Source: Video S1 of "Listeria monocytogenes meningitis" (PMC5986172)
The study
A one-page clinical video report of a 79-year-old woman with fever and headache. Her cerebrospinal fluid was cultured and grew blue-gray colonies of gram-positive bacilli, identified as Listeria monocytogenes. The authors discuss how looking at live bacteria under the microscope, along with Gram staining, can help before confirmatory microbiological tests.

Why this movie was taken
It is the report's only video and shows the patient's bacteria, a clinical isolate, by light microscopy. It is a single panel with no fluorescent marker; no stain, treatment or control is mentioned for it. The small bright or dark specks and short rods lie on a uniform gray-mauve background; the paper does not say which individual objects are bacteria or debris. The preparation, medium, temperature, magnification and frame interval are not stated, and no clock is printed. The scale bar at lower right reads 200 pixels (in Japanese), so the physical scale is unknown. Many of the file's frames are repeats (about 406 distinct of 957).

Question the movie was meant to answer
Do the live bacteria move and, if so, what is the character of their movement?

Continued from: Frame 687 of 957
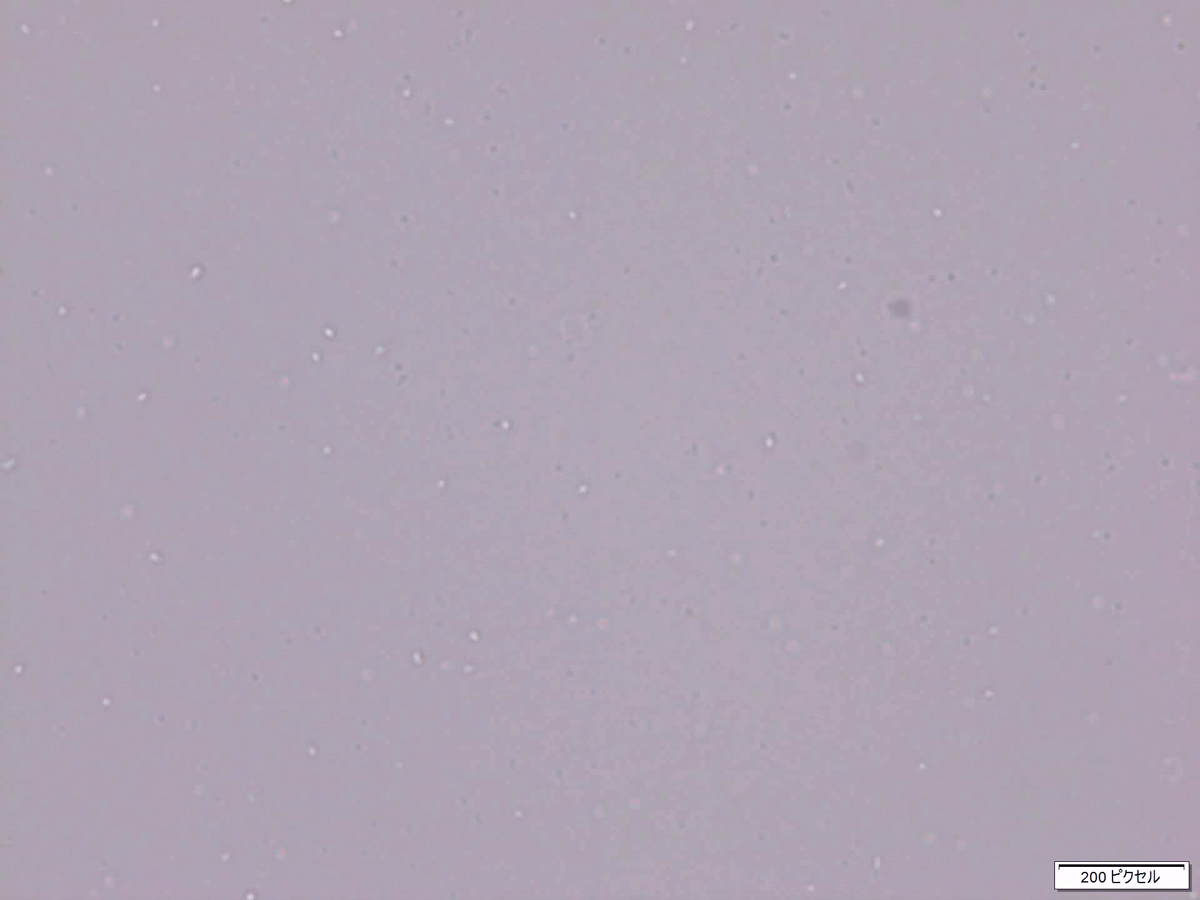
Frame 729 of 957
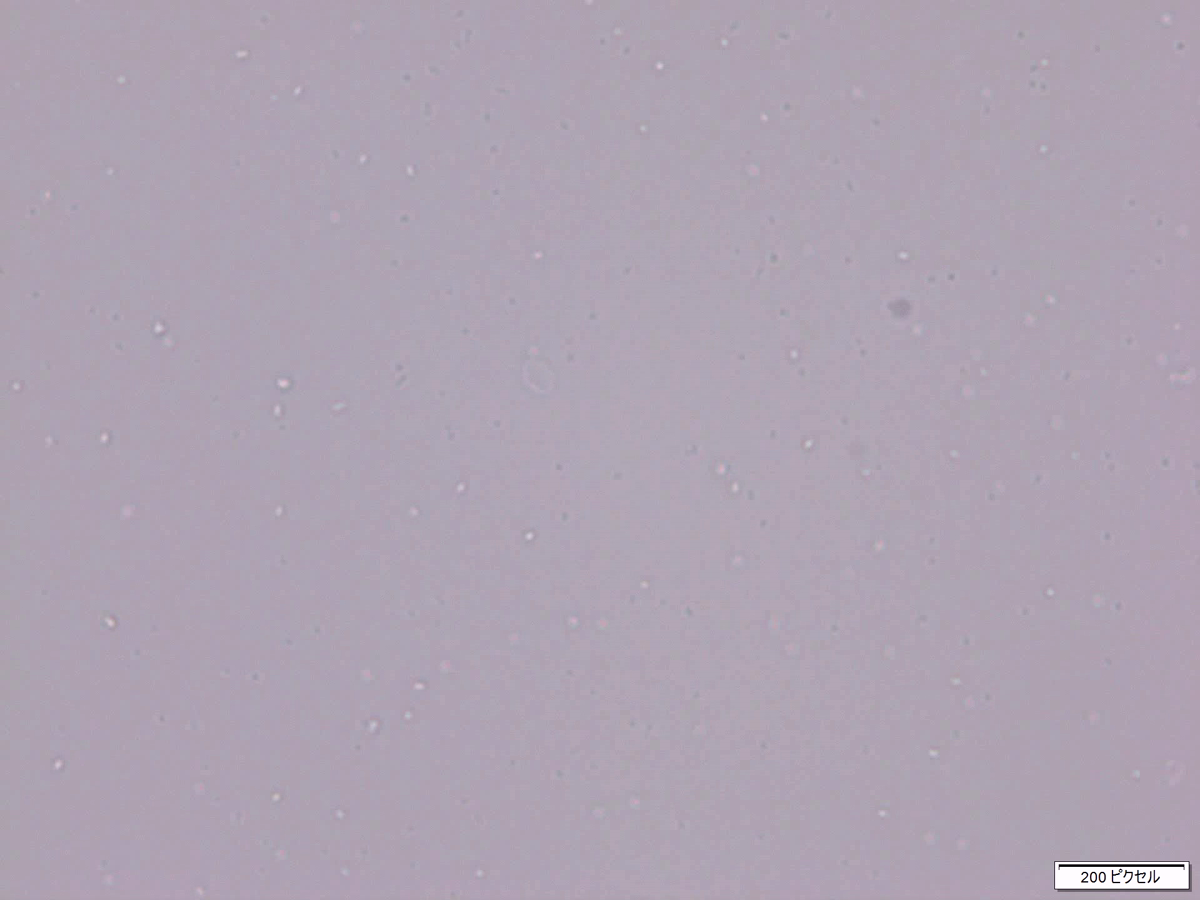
The current has swung back toward the scale-bar edge and still carries the suspended cells, correcting the nearly sideways course seen before. In the lower area away from the bar, several followed cells start with small, more sideways steps, then bend toward that edge. Distant cells end with similar oblique displacements, as a shared turn in flow would produce.

A faint ring near the centre, about three times as wide as a rod is long and probably debris, a bubble or a cell remnant, can be followed continuously. It shifts by almost the same amount and in the same direction as the typical cell. It therefore serves as a probable passive tracer and strengthens the case for drift.

Most followed cells lengthen their steps together as the turn completes, then hold a steadier pace. One slow cell near the side edge speeds up later than the rest, as though it had moved into faster fluid; a brief swim along the current is not excluded. A large rod elsewhere in this area repeatedly turns its long axis, shortening and re-extending, while its pace simply follows that shared change, so its turning needs no flagella.

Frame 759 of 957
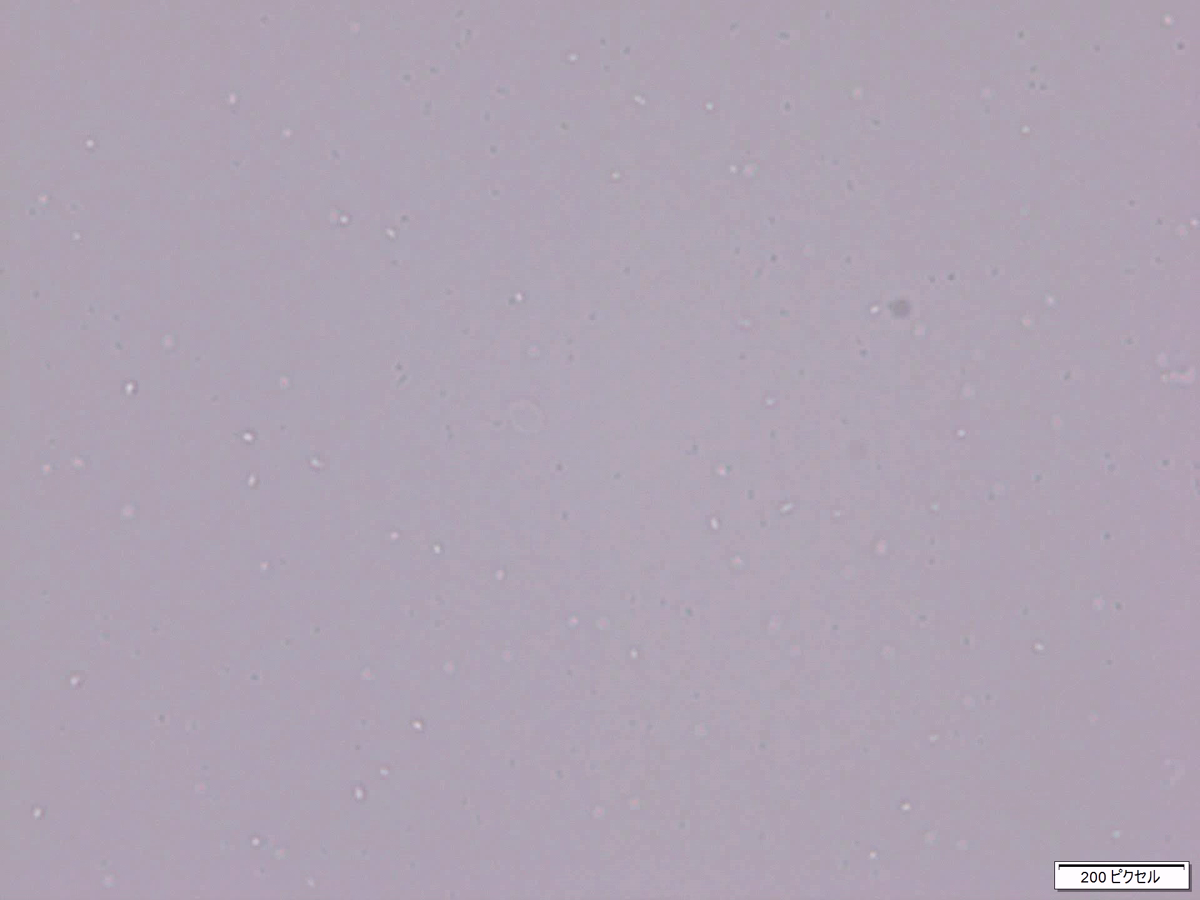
The current still carries the suspended cells, now mainly toward the scale-bar edge with a smaller veer away from the bar's side. The large faint ring near the centre can be followed throughout and takes a similar course, over a somewhat shorter path. A body that is probably not a bacterium therefore travels with them, which strengthens its reading as a passive tracer.

In the lower area away from the bar, one cell heads almost straight for the bar's edge while two close neighbours veer sideways and travel farther, so their spacing opens. It brightens midway, suggesting a change of depth; slower fluid plus Brownian motion probably suffices, though weak swimming could also shift its path.

Higher in this area, two stacked cells draw apart by about half their original gap, then hold that spacing. Different fluid layers, later becoming similar, would explain this without division. No followed cell reverses against the drift.

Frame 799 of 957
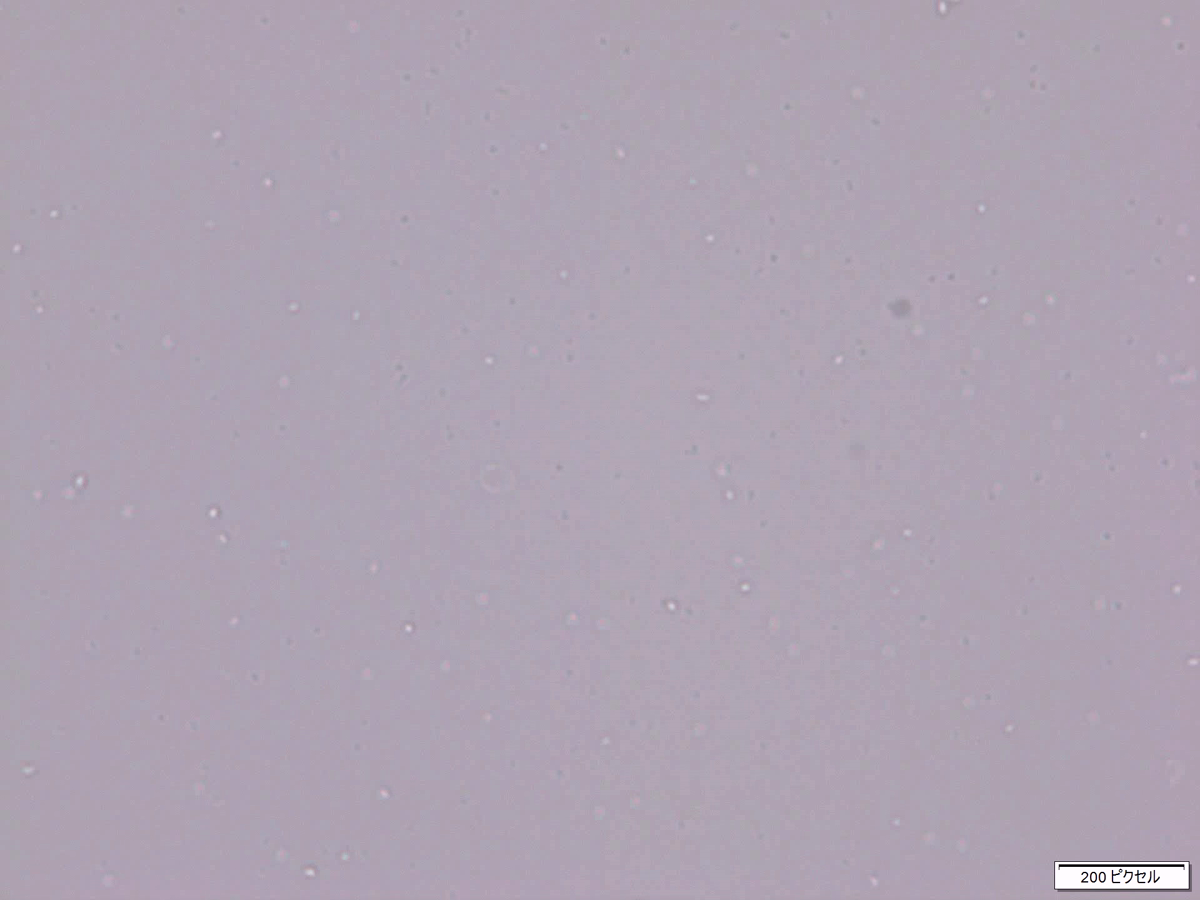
The current still carries the suspended cells mainly toward the scale-bar edge, with a smaller veer away from the bar's side, and the passive ring near the centre takes a similar course. No cell I can follow runs against it.

In the lower area away from the bar, one cell slows steadily and fades, almost stopping, while a close neighbour keeps its pace. It is probably moving into slower fluid nearer the glass; lasting adhesion is not shown. The two stacked cells, which had separated and held their spacing, now close by about a third as their connecting line swings to one side and back to the other. Separate cells in slightly different layers, jostled by Brownian motion, fit better than a linked pair.

Farther from the bar, two faint cells creep at about a third of the pace of a brighter one, which catches up and forms an apparent trio. Unequal drift explains this gathering without attraction or division, although weak swimming remains unresolved.

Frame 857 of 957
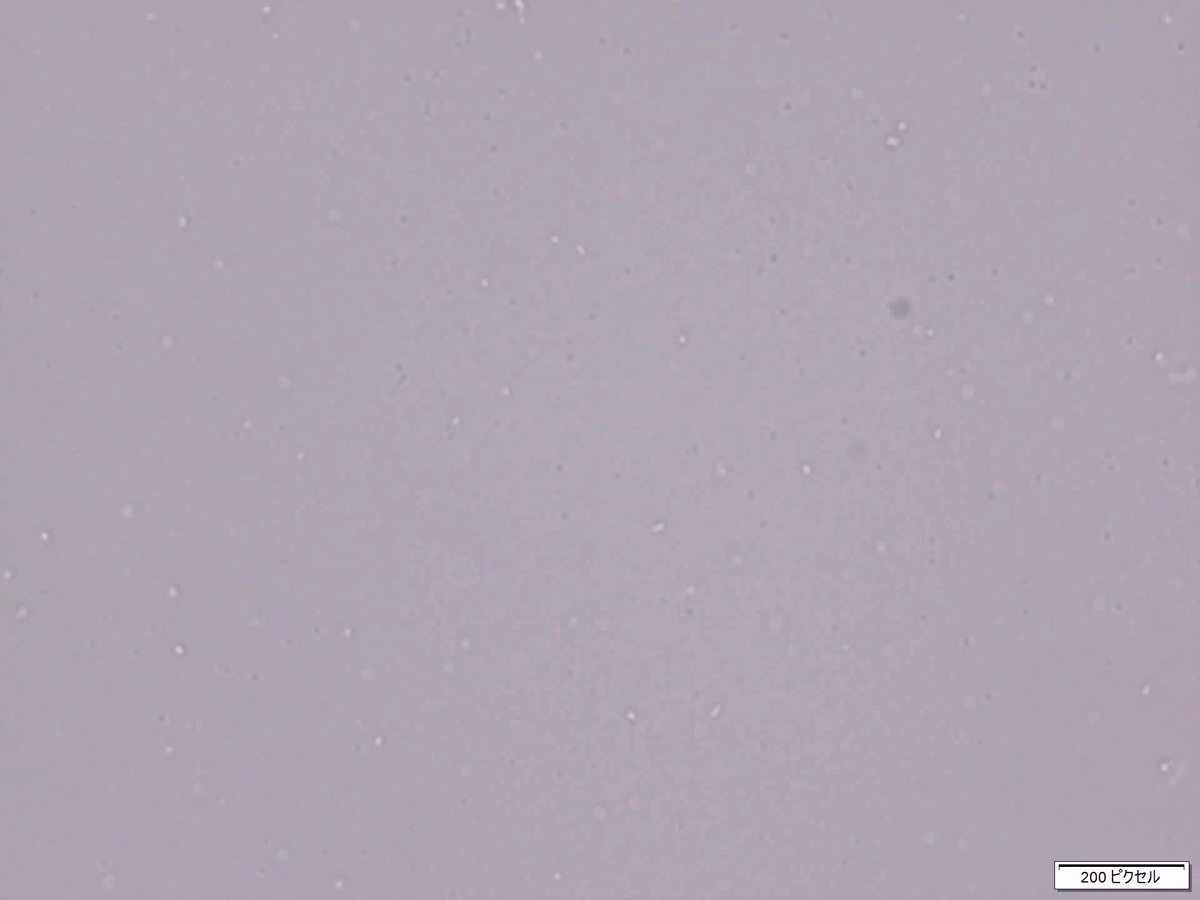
The current still carries the suspended cells toward the scale-bar edge, with a smaller veer away from the bar's side. The passive ring near the centre takes a similar course, and no cell I can follow reverses.

In the lower area away from the bar, the apparent trio comes apart. Its faster cell merges briefly with a slow one, overtakes it and covers nearly three times its distance, confirming a passing encounter rather than attachment or division. The overtaken cell then sharpens while the faster one fades, so both are probably changing depth.

The two stacked cells hold their spacing at first, then the leader pulls ahead until the gap roughly doubles. That supports separate cells in unequal fluid layers, not a linked pair. A faint cell nearby, possibly the one that nearly stopped earlier, advances slowly but steadily and brightens; if so, it had not adhered. Drift and changing depth still suffice, though weak swimming along the current remains possible.

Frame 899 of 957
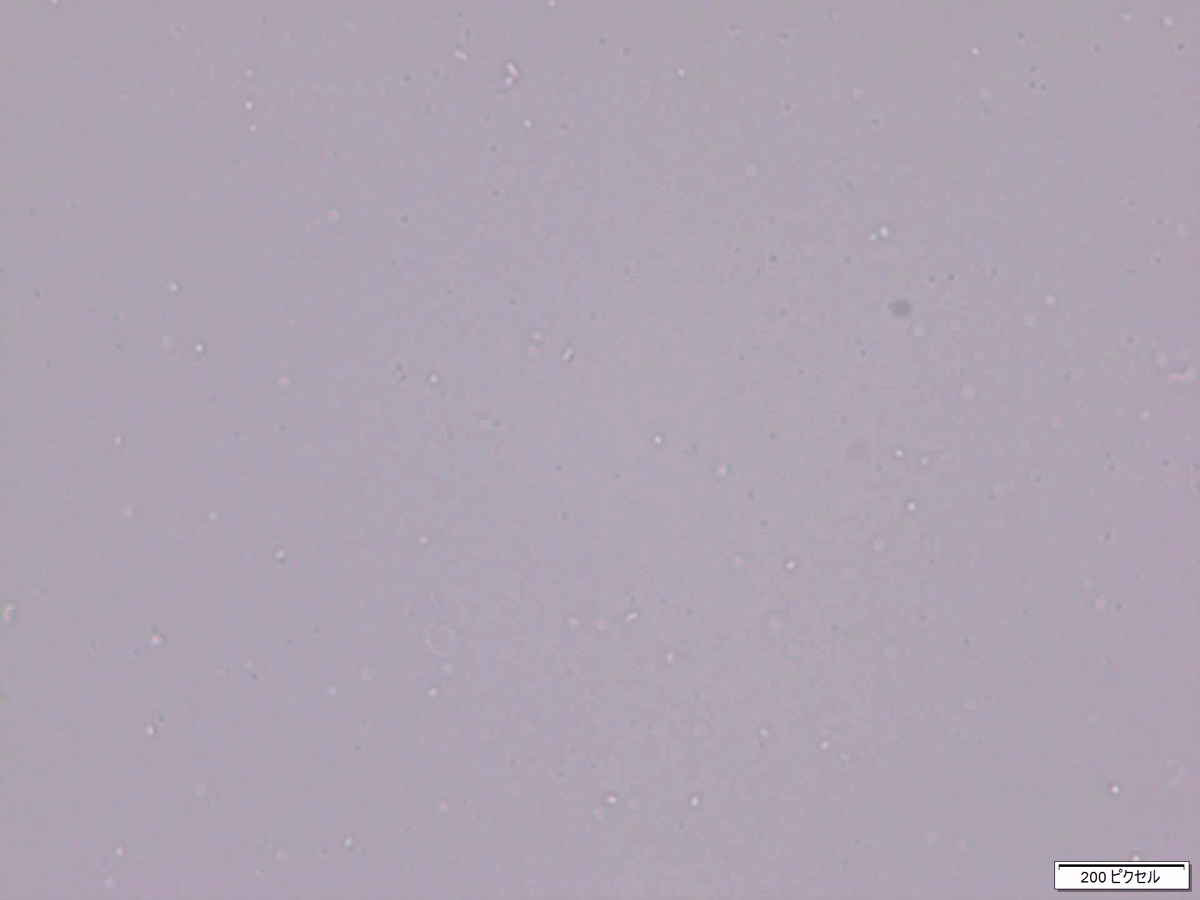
The current still carries the suspended cells mainly toward the scale-bar edge, with a small veer away from the bar's side. Cells from one side of the field to the other cover similar oblique distances, and the large passive ring near the centre travels with them over a somewhat shorter path. No cell I can follow reverses.

In the lower area away from the bar, one bright cell slows steadily, slips sideways, then almost stops, while the cell just ahead keeps going and their gap grows by more than half. The slowing cell is probably entering slower fluid near the glass, and its sidestep is small enough for Brownian motion. Brief surface contact or feeble swimming remains possible, but lasting adhesion is not shown.

Two close cells above the fixed dark smudge first stand clearly apart, each turning its own axis, then merge into one outline and reappear on opposite sides of each other. The trailing cell has probably passed over or under the leader at another depth; a linked pair would not open such a gap.

Near the edge opposite the bar, by contrast, a bent two-lobed body folds and straightens as it drifts while its halves stay joined. It is probably two unseparated daughter cells, with smaller cells close beside it, and its bending needs no flagella.

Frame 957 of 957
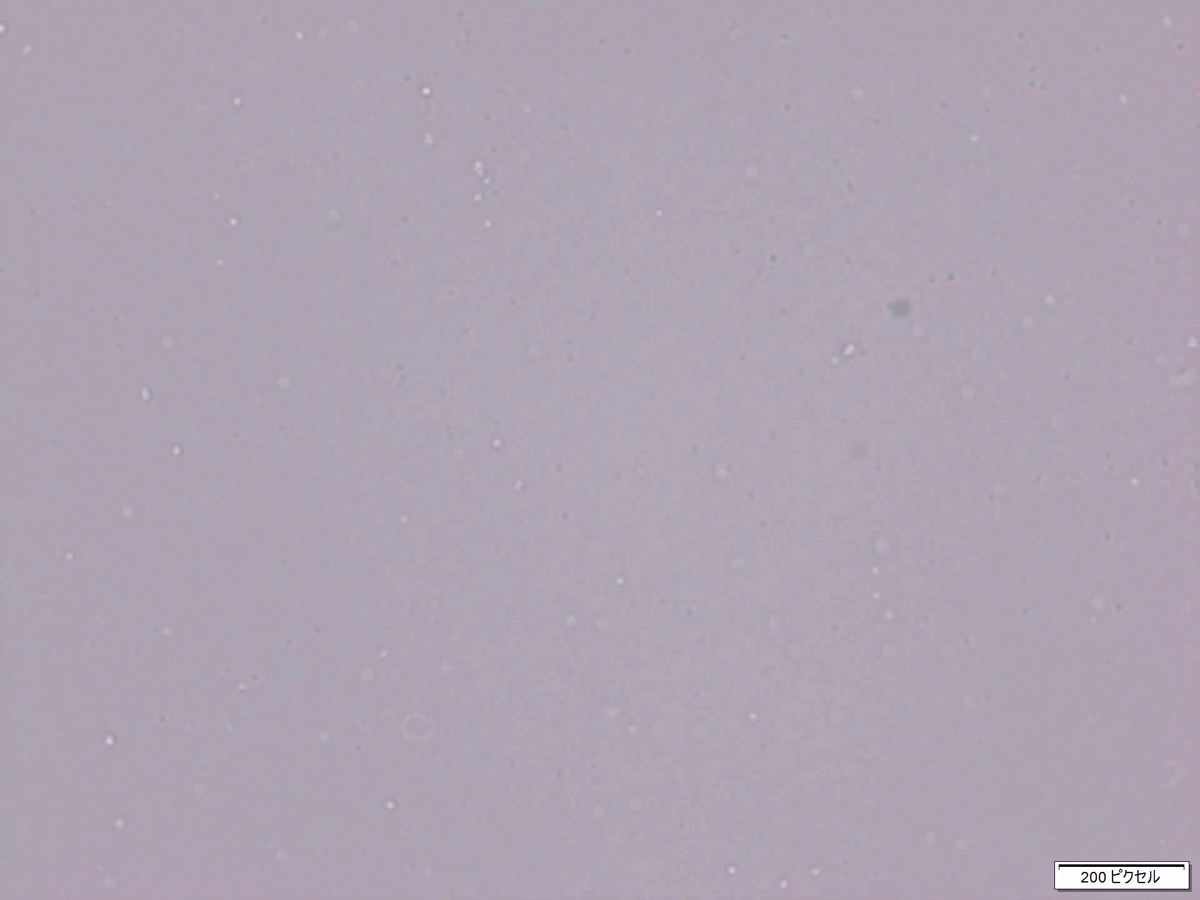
The current still carries the suspended cells toward the scale-bar edge with a smaller veer away from the bar's side, and the passive ring near the centre goes with them. No cell I can follow reverses. In the lower area away from the bar, a bright cell, probably the one that nearly stopped earlier, keeps pace with the cell ahead. Their gap widens slightly, then narrows, so it had not adhered.

Near the edge opposite the bar, a nearly touching pair of small cells draws apart until its gap roughly doubles. Division normally takes tens of minutes, so cells separating in unequal fluid layers are likelier. Just behind them, the bent two-lobed body keeps turning and folding with its halves joined, the better candidate for unseparated daughters. The pair above the fixed smudge drifts past it while its gap slowly grows and one member fades, so they are probably separate cells at different depths.

Over the whole movie, these bacteria show drift, jitter and passive turning, not convincing tumbling motility. Across the flow, followed cells wander as diffusing particles do, with no sign of persistent runs. Weak or very brief swimming remains possible; still fluid and a killed-cell control would be needed to decide.

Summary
*Listeria monocytogenes* is a short rod. In other work it swims with peritrichous flagella, whose motors alternate runs with reorienting tumbles; it is motile at 22–28 °C and usually non-motile at 37 °C (PMC3150276). Here the likely bacteria form two populations. One stays in place from frame 1 to 957, probably as cells or debris on glass. The other is suspended and travels with its fluid.

From 1 to 177 suspended cells drifted toward the scale-bar edge and were replaced by others. From 177 on they also veered away from the bar's side, and cells in both halves of the field swung sideways together near 217–250, 325–335, 505–515 and, most strongly, 659–685. Near 577–581 the focus jumped: fixed specks blurred while drifting cells stayed sharp. Drift became faster afterwards, and by 729–957 was nearly twice that of 241–400. Rods turned throughout without bursts of travel, and most close encounters came apart. Frame numbers are not real time, because many frames repeat and no interval is given.

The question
The movie answers partly. The suspended bacteria move, but what it shows is mainly drift with jitter and passive turning, not convincing tumbling motility. Three findings favour a current. Distant cells change direction together. A large, probably non-bacterial ring, followed from 529 to 957, takes the same course, including the sideways swing at 659–687. Once the shared drift is removed, cells wander across it in proportion to time, as diffusing particles do; adding simulated runs at only a fifth of the drift speed to the same tracks would have been noticeable. No fast cell crossing the drift was found after 177.

The small departures at 299, 579 and 687 could be Brownian motion or weak swimming. Very slow, brief or rare swimming would escape these tests, so the movie does not show that the isolate is non-motile. Sealed, still preparations grown at 25 and 37 °C, with killed cells, would decide.

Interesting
1. When the focus jumped near 577–581, most fixed specks, dark and bright, blurred together and stayed blurred to 957. They probably lie on a surface below or above the drifting cells; dirt on the camera would not defocus this way. Faster drift after the jump fits a view farther from that surface, but cells followed across it also sped up, so the current probably quickened too. Confidence is high for a separate plane and low for living cells. Focal stacks, a viability stain and a gentle wash would test adhesion.

2. Close company is poor evidence of attachment here. Two rods near the bar travelled together from 339 to about 445, yet their gap varied about threefold and each turned separately. The best candidates for joined cells are a two-lobed body at 617–687 and a bent one at 857–957 that folds without parting. They may be daughters whose shared wall is not yet cut; in another gram-positive bacterium, *Enterococcus faecalis*, a wall hydrolase makes that cut (PMC9108991). Confidence is moderate. Membrane staining and longer tracking would show a shared septum.

3. The drifting ring is about three rod-lengths wide and stays equally clear through the focus jump, so it is suspended. It could be a host-cell ghost, perhaps a lysed red cell if the sample was cerebrospinal fluid, or a bubble or debris. Confidence is very low. Phase contrast, membrane dye and a bacteria-free control would identify it.

